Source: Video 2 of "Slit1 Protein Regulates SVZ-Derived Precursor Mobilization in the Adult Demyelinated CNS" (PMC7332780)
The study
The authors compare Slit1+/- (control) and Slit1-/- mice to ask what Slit1 does in developmental myelination, in the response of neural precursor cells (NPCs) to demyelination of the corpus callosum, and in NPCs in culture.

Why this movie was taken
It belongs to the culture assay. Cells from cerebral hemispheres of newborn (P1) mice were selected with anti-PSA-NCAM, grown floating for 5 days to form neurospheres, then plated on poly-ornithine/laminin and filmed. It is a single field with one neurosphere and a few separate cells nearby, in what looks like phase contrast, with no fluorescent marker shown. The methods give one frame every 15 min for 12 h; no clock or scale bar is visible and the exact span of this file is not stated. The file has no descriptive caption or label, so the genotype (Slit1+/- or Slit1-/-) is unsure.

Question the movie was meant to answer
How do the cells of a plated neurosphere behave over time, including any movement, its direction and its arrangement, for comparison between genotypes?

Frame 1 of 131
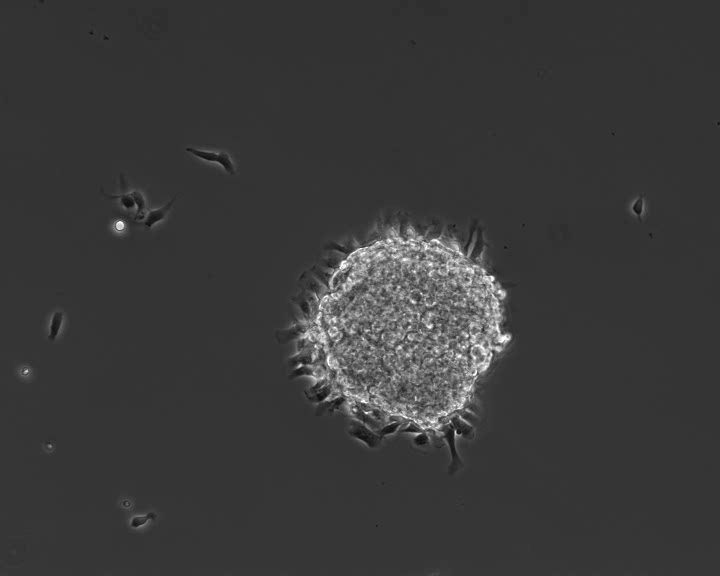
The neurosphere is a ball of neural precursor cells, grown from newborn forebrain cells selected for PSA-NCAM, a polysialylated adhesion molecule typical of migratory, lineage-restricted precursors. Afloat, the cells hold together mainly through cadherins and other cell-cell contacts; on laminin, integrins offer a competing attachment, and cells at the base can pull outward by actin-driven protrusion. In other work, such precursors leave a sphere radially, singly or as chains crawling along one another. Slit1, a secreted ligand for Robo receptors, could alter how far, in which direction or how cohesively they go, which is what the genotype comparison tests; this sphere's genotype is not known.

The sphere has already attached and begun to spread. Its core is still thick and tightly packed, scattering light as a bright mass, while flattened, phase-dark cells form a short fringe about one or two cells deep. Most of them point away from the core, so outgrowth starts out radial, but it is uneven: one flank has few spread cells and carries small rounded ones instead, probably loosely attached or dying. The few separate cells, mostly spindle-shaped with one or two processes, have adhered and polarised on their own, showing that the substrate supports attachment without the sphere.

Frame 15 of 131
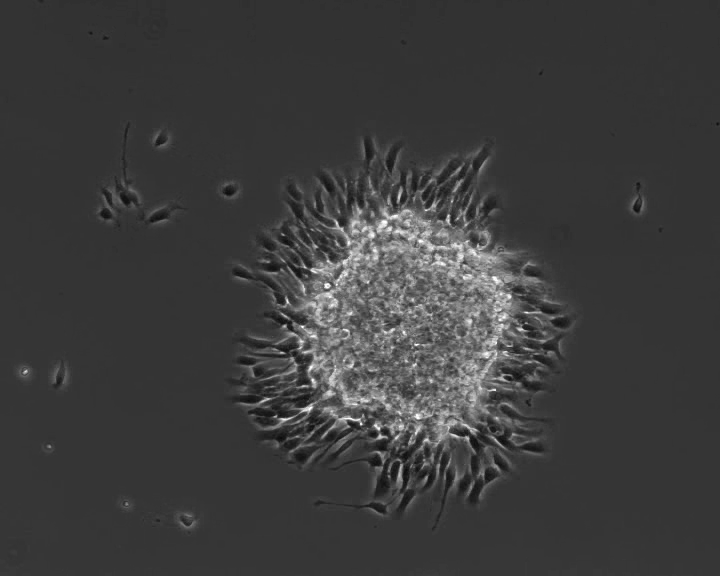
The precursors are now leaving the sphere on nearly all sides. The fringe has deepened to several cells, mostly spindle-shaped and lying side by side with their long axes radial. The flank that had few spread cells has filled in, so it was late rather than inactive. Traction through integrins on laminin probably drives the exit, while crowding and contact repulsion would favour the outward direction; a repellent released by the sphere, such as Slit1, is possible but cannot be separated from these here. The core keeps its width while its edge becomes less sharp, consistent with flattening as its margin supplies cells.

Away from the sphere, two cells joined end to end pull apart: the waist between them thins to a thread and then parts, and both shorten. This looks like the end of a division, with crawling daughters stretching their last bridge, but rounding was not filmed, so two touching cells drawing out a strand would look similar. In the small cluster, one cell sends out a long, straight process with a swollen, growth-cone-like tip, and a bright, rounded cell beside it attaches and spreads. The substrate therefore supports process growth as well as crawling. Some sampled frames are duplicates, so the apparent pauses are not cell arrests.

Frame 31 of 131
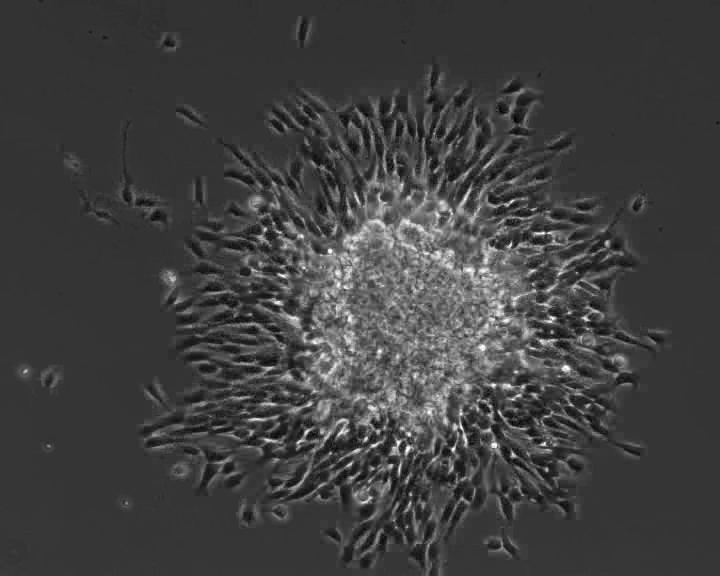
The neural precursors keep streaming out radially, and the migrating zone is now roughly twice as deep as before. Inner cells stay elongated and closely aligned, so many probably crawl along neighbours as well as laminin. At the front the cells space out, and a few lose visible contact, as if adhesion to neighbours is giving way to independent crawling. The dense core's sharp margin becomes a diffuse, thinner zone, supporting the idea that it supplies the outgrowth.

Radial exit does not require uniform attraction or a Slit1 gradient; crowding and free space ahead could suffice. Of the pair that separated, one cell moves farther from the sphere while the other is met by the front. The lone cell on the opposite side hardly moves, although the front almost touches it. The one beside the debris first edges away from the sphere, then turns back. Lone cells therefore behave individually, and repulsion at a distance is not evident.

Several cells round up near the rim. One becomes bright and stays round for a few successive pictures, long enough for mitosis, but attachment without spreading would look similar and no daughters are resolved. The small cluster loosens while its long process stays in place.

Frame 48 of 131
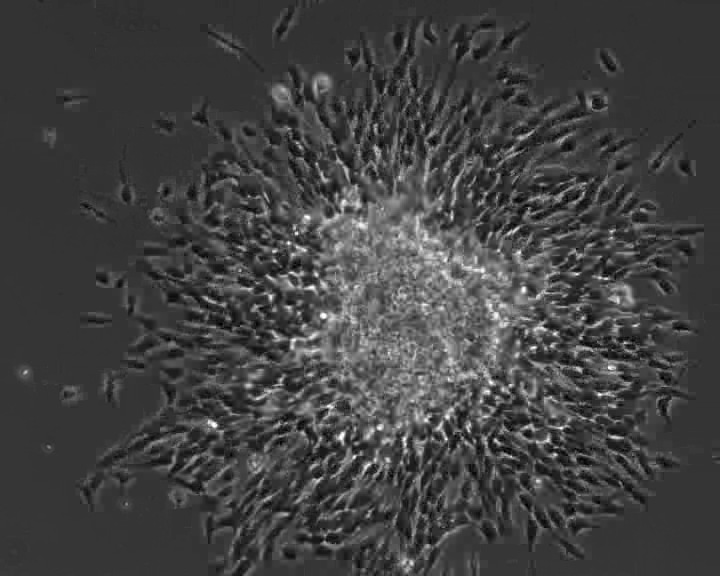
The precursors keep moving out radially, but the population is becoming less cohesive. The front advances on every visible side, and more cells at the rim crawl alone, some turned obliquely to the radius, as expected once neighbours no longer constrain their direction. Behind them, cells beside the core look shorter and less strictly aligned on one flank, perhaps because newly released cells are still polarising in a crowded zone.

The core loses the domed lobes on its margin and its edge thins, so flattening and cell release still feed the outgrowth. Division may add cells: two bright, rounded cells appear near the rim, but no separation into daughters is seen.

The front reaches the sphere-facing cells of the small cluster, where the long process is shortening. On the opposite side it meets the lone cell that hardly moved, touching it with a process before the two merge into the fringe. The other lone cell, beside the stationary debris, keeps coming toward the sphere, by a little less than its own length. Separate and outgoing cells thus approach and touch each other, which argues against a strong, uniform repellent at that distance, though only two cells show it.

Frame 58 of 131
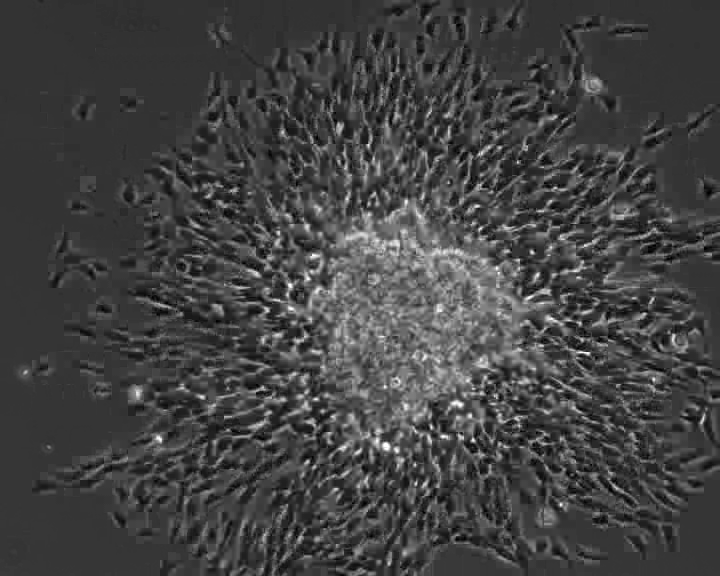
The precursors keep colonising the laminin radially. On the flank where I saw short, poorly aligned cells, those in the middle of the migrating zone are now longer and mostly radial, while those against the core stay short. This supports the idea that newly released cells polarise as they move out. A multi-cell strand also lengthens outward, its cells nearly end to end, so at least some migration remains chain-like even as other rim cells crawl alone or turn sideways.

The core thins on one side, where its hazy shoulder gives way to flattened cells, but most of its width persists. Migration is therefore outrunning its dispersal, and division could help replace departing cells.

The two rounded rim cells are gone by mid-interval. They may have divided and respread, but I cannot identify daughters, and reattachment or drifting away would look similar. Other rounded cells appear near the rim. Outgrowth is still broadly symmetrical, which does not show whether Slit1 is involved.

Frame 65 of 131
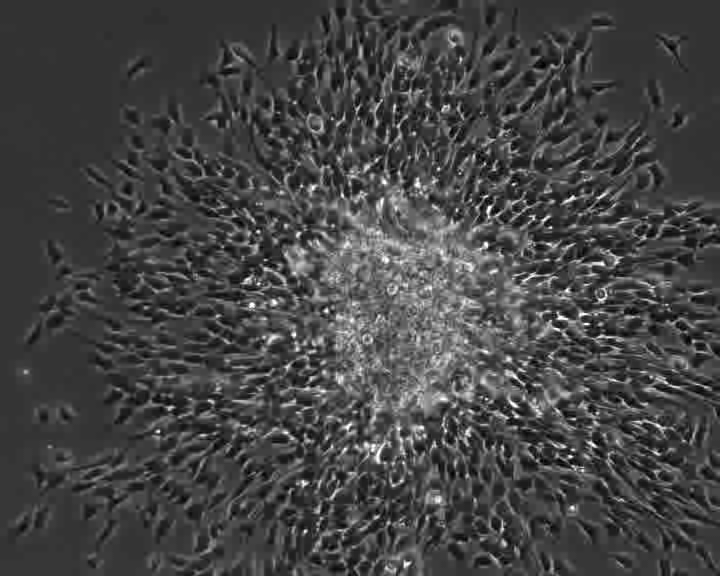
The core is now dispersing visibly as its precursors flatten and move into the surrounding migratory layer. The dense, refractile mass narrows and its shoulders open into a thinner zone where individual rounded and elongated cells can be made out. Some of that added detail may come from a focus shift, but the loss of sharp core margin is clear. Cell-cell adhesion there is probably yielding to traction on laminin, as it did earlier at the rim.

The front still advances radially. Cells fill the notch at one edge and surround the small cluster's former position, where its long process is no longer distinct. The multi-cell strand becomes part of a broader, looser front, so it was a temporary arrangement rather than a persistent chain. Elsewhere cells remain aligned but more spaced, as expected when migration outpaces supply.

The lone cell that had been approaching the sphere is met by the front and merges with it. Near the stationary debris, two similar cells now lie side by side. They are not its daughters: the first to get there came from the front and passed the lone cell on its way out. The second appears beside it one picture later, so it could be another emigrant or a sister.

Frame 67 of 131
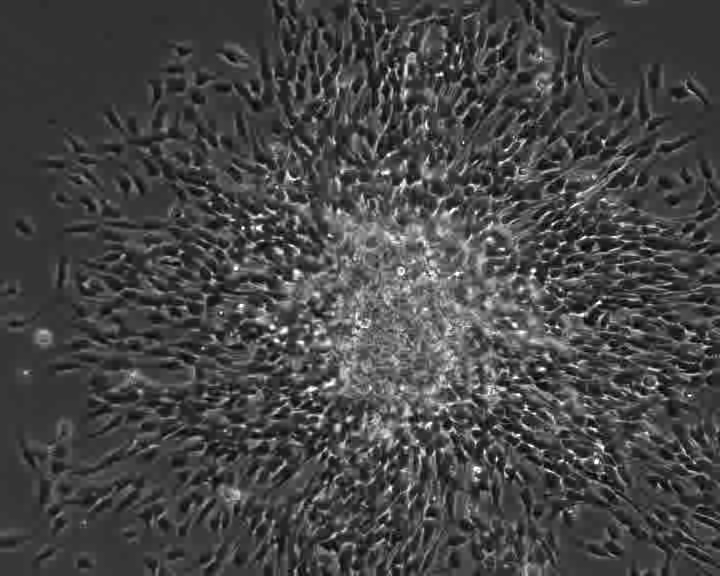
The neural precursors continue their steady exit, and the front lies farther out on bare laminin on one flank, where stationary debris rules out field drift. The apparent leap need not be a surge: cells move by an ordinary step between the first two pictures and then jump about twice as far to the last, as expected if pictures are missing there. Continued traction on laminin probably drives the advance, with the core still feeding it: its dense mass dims and retreats at one margin, where discrete rounded and elongated cells replace it. It is presumably losing thickness as cells settle, although focus could contribute to the dimming.

Inner cells remain broadly radial, but the advancing rim is looser, with gaps between cells and several turned obliquely or along the edge, consistent with weaker neighbour guidance there.

The side-by-side pair near the debris is joined by at least one more profile before the front overtakes that area. Since the first of them came from the front, recruitment is the likelier source, without excluding division. Rounded cells change across the missing stretch, so their fate cannot be read. Nothing here separates a Slit1 effect from crowding-driven dispersal.

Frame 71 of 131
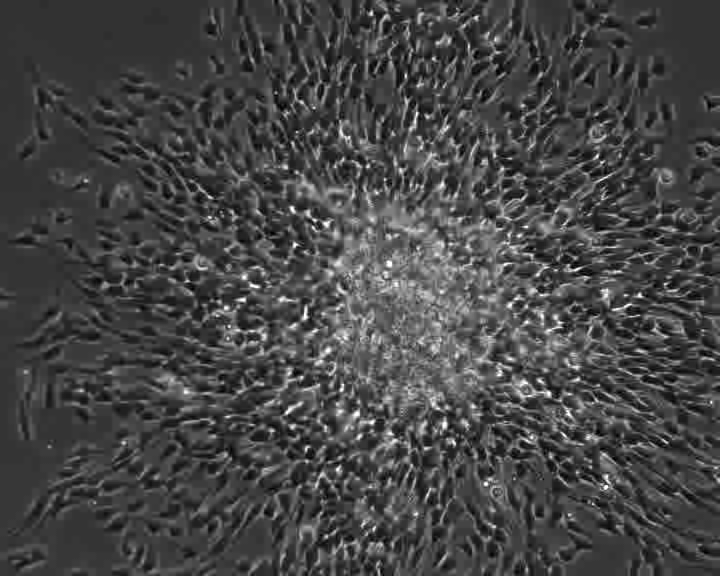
The precursors keep spreading radially, and the leading edge is breaking into small groups. On the flank with the stationary debris, cells reach well past their earlier limit, some in short end-to-end files that project outward with open laminin between them, others singly or turned along the edge. These files suggest that chain-like contacts form and dissolve repeatedly as cells crawl, rather than being lost for good at the front. On another flank, the elongated cells bordering the edge have given way to shorter, separate ones, as expected if neighbours no longer align them.

Beside the core, some cells are short and packed in a mesh, while along another margin slender radial cells replace haze. Release and polarisation therefore remain locally uneven. The core is more diffuse but hardly narrower, so it is probably losing height more than width, though focus may contribute.

A bright rounded cell near the front becomes irregular and then disappears as elongated cells occupy its surroundings; respreading, division or detachment would all fit.

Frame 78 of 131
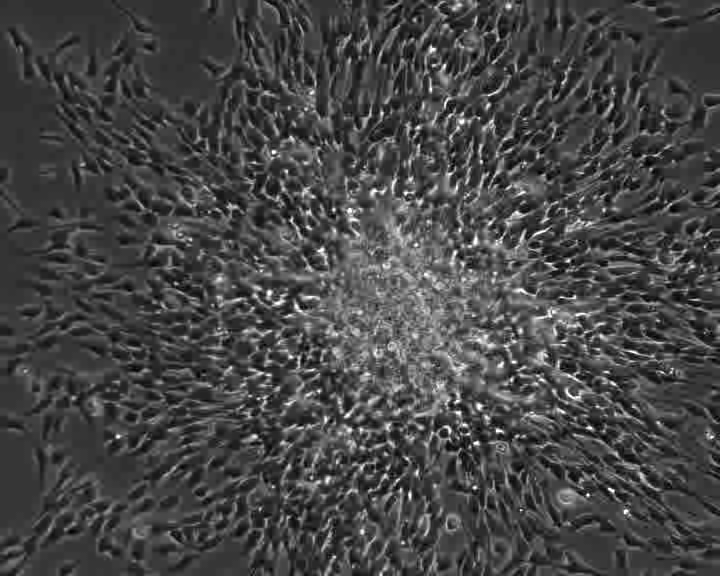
The core is now losing width as well as height, as its precursors join the migratory layer. On one flank its hazy margin gives way to elongated, outward-pointing cells, while small rounded cells become distinguishable inside the remaining mass. The pile there is probably only a few cells deep now, though focus may add to the clarity. This fits traction on laminin gradually overcoming cell-cell adhesion, and these rounded cells have probably not yet polarised.

At the front, the short end-to-end files on one flank are joined by more cells and become a broad, loose stream that reaches farther onto bare laminin. So files again act as temporary routes rather than fixed chains. Cells in the intermediate zone stay mostly radial, while those at the rim are spaced and variably turned. Open patches persist between streams, so dispersal is not a uniform sheet. Because cells now reach the field edge on most sides, the true front and its symmetry can no longer be judged fully, and any Slit1 contribution remains unresolved.

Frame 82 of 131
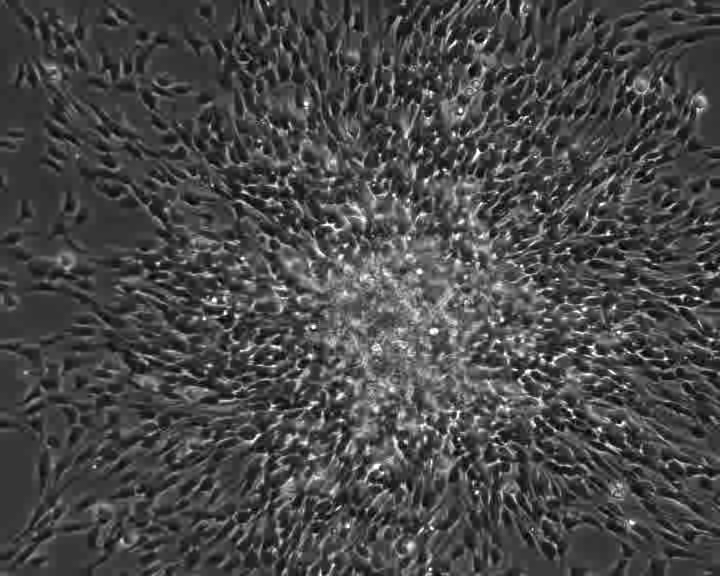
The core is opening into a lower, looser mound as its precursors come down onto the substrate. The compact haze breaks up into small rounded profiles and gaps, and on the flank facing the densest streams some of it now lies farther out. Its overall extent shrinks slightly and then looks broader in the last picture, so I cannot say whether the core as a whole is widening; focus could produce such a change. Cells bordering it stay short and meshed, while those further out are long and radial, again consistent with polarisation following release.

At the periphery, precursors scatter into the bare notch between two streams, while on another flank they line up along the edge of open laminin instead of crossing it. Elsewhere, rounded cell-free patches open or persist between strands, so cells probably prefer to stay in contact and rearrange as loose networks. Contact guidance could explain this; local differences in coating could too. Bright rounded cells appear near the rim, but no division is resolved.

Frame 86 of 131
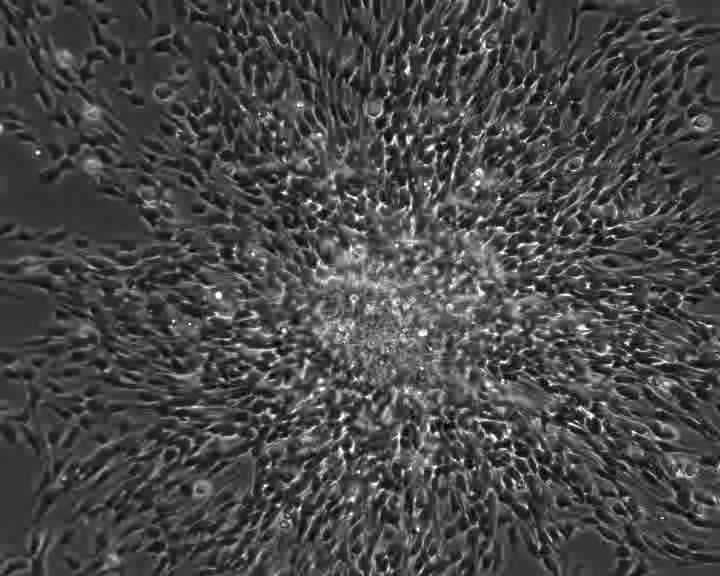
The precursors are consolidating their streams as well as spreading. On the flank with the open notch, a broad band of closely packed, elongated cells now reaches the field edge, while the separate cells that lay in the notch are gone and it looks emptier. They probably crawled back into contact with neighbouring streams, which would fit a preference for cell-cell contact, although they could also have left the field or detached. On the opposite side, outgoing cells occupy much of an open patch near the edge. At least there, bare laminin is permissive, so gaps need not reflect poor coating or repulsion.

The core dims, and discrete cells become visible closer to its centre, leaving a smaller grainy mass. This supports continued thinning and release, though focus may exaggerate it.

Several rounded, bright-rimmed cells appear within the streams and at their edges. Mitotic rounding is possible, as is detachment; no daughter separation is resolved.

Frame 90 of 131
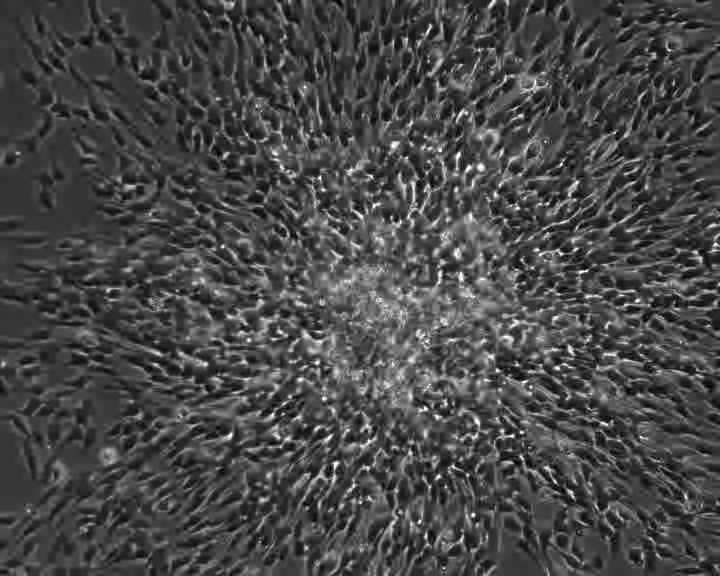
The core is merging into the migratory layer as its precursors keep settling and polarising. Its grainy mass spreads and no longer has a clear boundary, although its overall extent changes little. Along two of its margins, slender cells pointing outward now begin close to the remaining pile, where short, meshed cells were common before. This suggests that cells can now polarise soon after they are released, probably because crowding there has eased, though a focus change may sharpen them.

At the periphery, a small cluster of precursors moves into the open notch and more cells line its upper side, so the emptying I described was temporary: cells explore this laminin and may retreat or pass through. The patch near another field edge is also partly occupied. Elsewhere, loose strands still enclose cell-free spaces, so contact-guided networks and dispersal coexist.

The conspicuous rounded cells on the streams keep nearly the same places into the next distinct picture, so they are not drifting freely. They are probably tethered, and either mitosis or loose attachment would fit. They are gone only after a stretch in which pictures seem to be missing, so I cannot tell whether they divided, respread or detached.

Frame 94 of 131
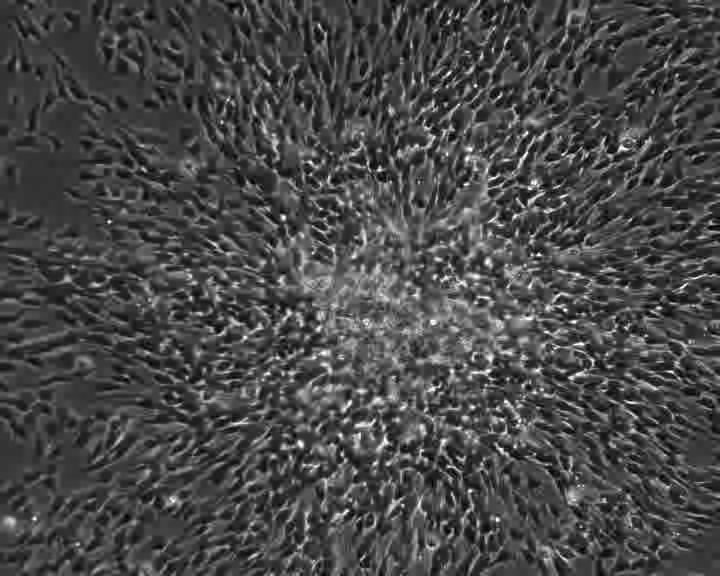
The core is opening from its margin as precursors release and polarise beside what remains of it. On one flank, a fan of slender cells converges on the edge of the remaining haze, so radial order now begins at the margin of the former sphere there. Inside it, cells still show no common direction, probably because neighbours press from every side. Release is also uneven around the rim: on the opposite flank the cells next to the haze remain short, bright and packed, and look more numerous, probably because they have just come down from the pile and not yet elongated. A focus change could contribute to both impressions.

At the periphery, the small cluster that had entered the open notch is gone again, and a gap widens between an isolated strand and the main stream. This supports transient exploration followed by return to neighbours or passage out of view. Open patches on another side fill, so laminin there is permissive. Large rounded cells among the outer streams again vanish without visible daughters, and the genotype effect remains unresolved.

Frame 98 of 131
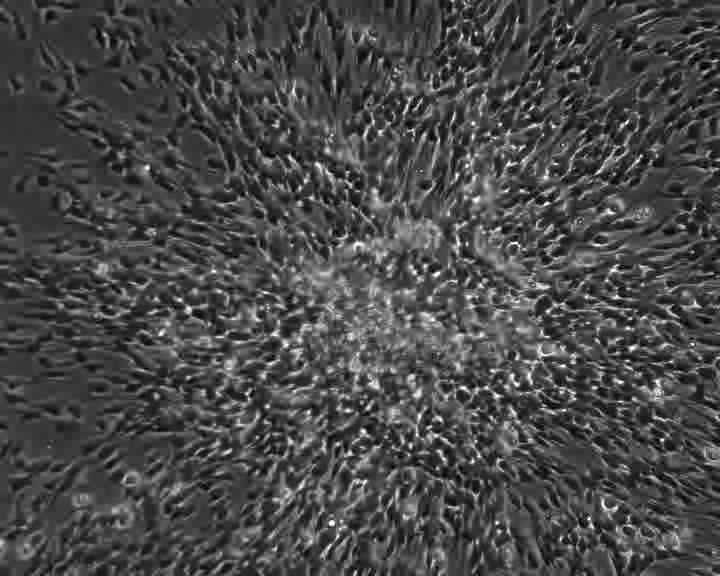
The precursors at the periphery are shifting from streams toward scattered, independent crawling, while the former core stays a thin, uneven pile. Near the open notch, the strand that bordered it breaks into separate short cells, and others spread out singly over laminin that was bare. The neighbouring stream also loosens, with wider gaps between its cells. Cell-cell contacts are probably yielding to traction on laminin as density falls there, so return to neighbours is not a fixed rule.

At the centre, hazy patches now lie at the base of the fan, where some cells are probably still piled or focus has changed. Beyond them the fan keeps its radial order, so the haze is no sign that alignment is being lost. Short, crowded cells still border the opposite flank and merge outward into radial ones.

Ring-like, refractile rounded cells appear over several streams. They probably sit above the layer, loosely attached, dying or in mitosis; none visibly divides.

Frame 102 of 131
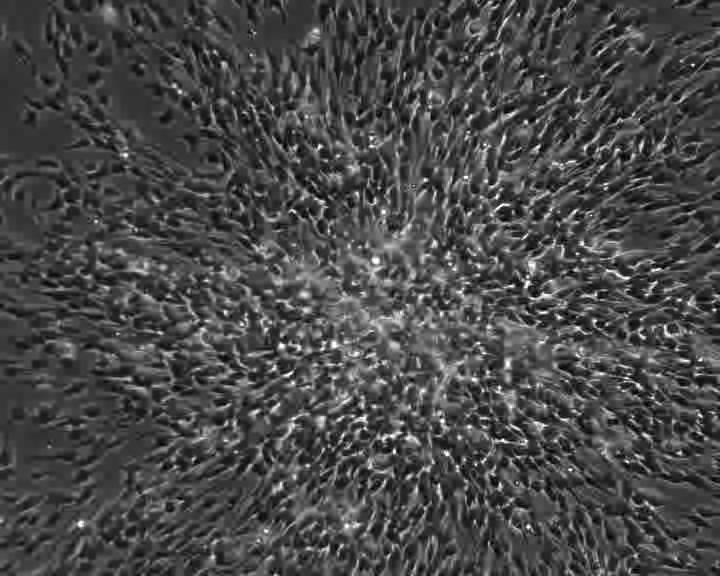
The former core is flattening further into the migratory layer as its piled precursors settle and spread. The hazy patches at the base of the fan break up, and slender outward-pointing cells lie beside the centre, so the piling I noted there was temporary or partly a matter of focus. On the flank toward the denser streams, some short, meshed cells give way to longer ones, in keeping with polarisation after release as crowding eases, but short cells persist among them. A low, grainy centre of unaligned cells remains, probably because neighbours there still press from all sides.

Near the open notch, bare laminin reappears between a loose strand and the main stream, and fewer single cells lie on it. My suggested shift to independent crawling was therefore local and reversible.

The ring-like cells over several streams are gone by the end, without recognisable daughter pairs. Pictures seem to be missing within this stretch, so their loss need not have been sudden or simultaneous, and division, respreading and detachment all remain possible.

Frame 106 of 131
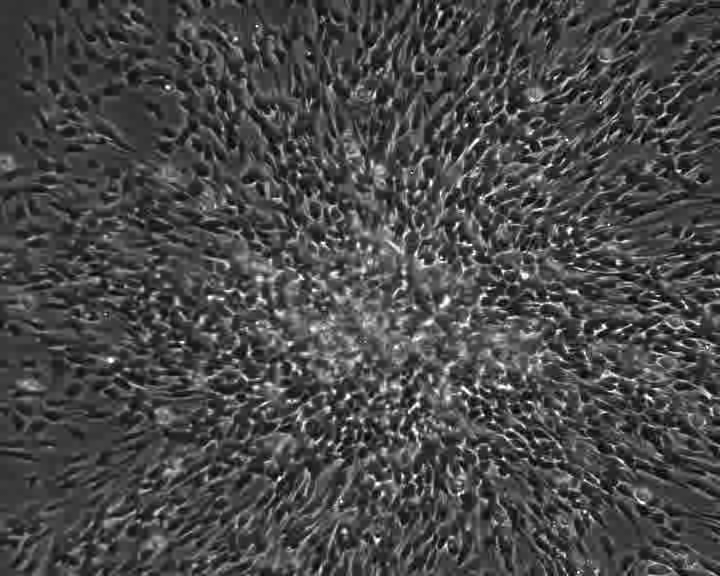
The precursors are evening out their distribution, spreading into remaining open laminin as the centre continues to supply a dense inner layer. In the open notch, scattered short cells now occupy much of the outer laminin, and the bare strip beside the main stream is reduced to a cell-bordered pocket. Gaps there are thus repeatedly entered, as expected of exploratory crawling on a permissive surface, though earlier retreats mean this may not last.

A broad, grainy patch persists at the centre, so some cells there are still stacked. Around it, short, tightly meshed cells border several sides, while long radial cells lie farther out. The fan keeps its outward alignment, even where its innermost cells look short. Newly settling cells probably replace those that polarise and leave, although individual cells cannot be followed and focus may alter the boundary.

New refractile rounded cells lie over the streams at different places, without resolved daughters; loose attachment remains as plausible as mitosis. The radial pattern still does not reveal a Slit1 effect.

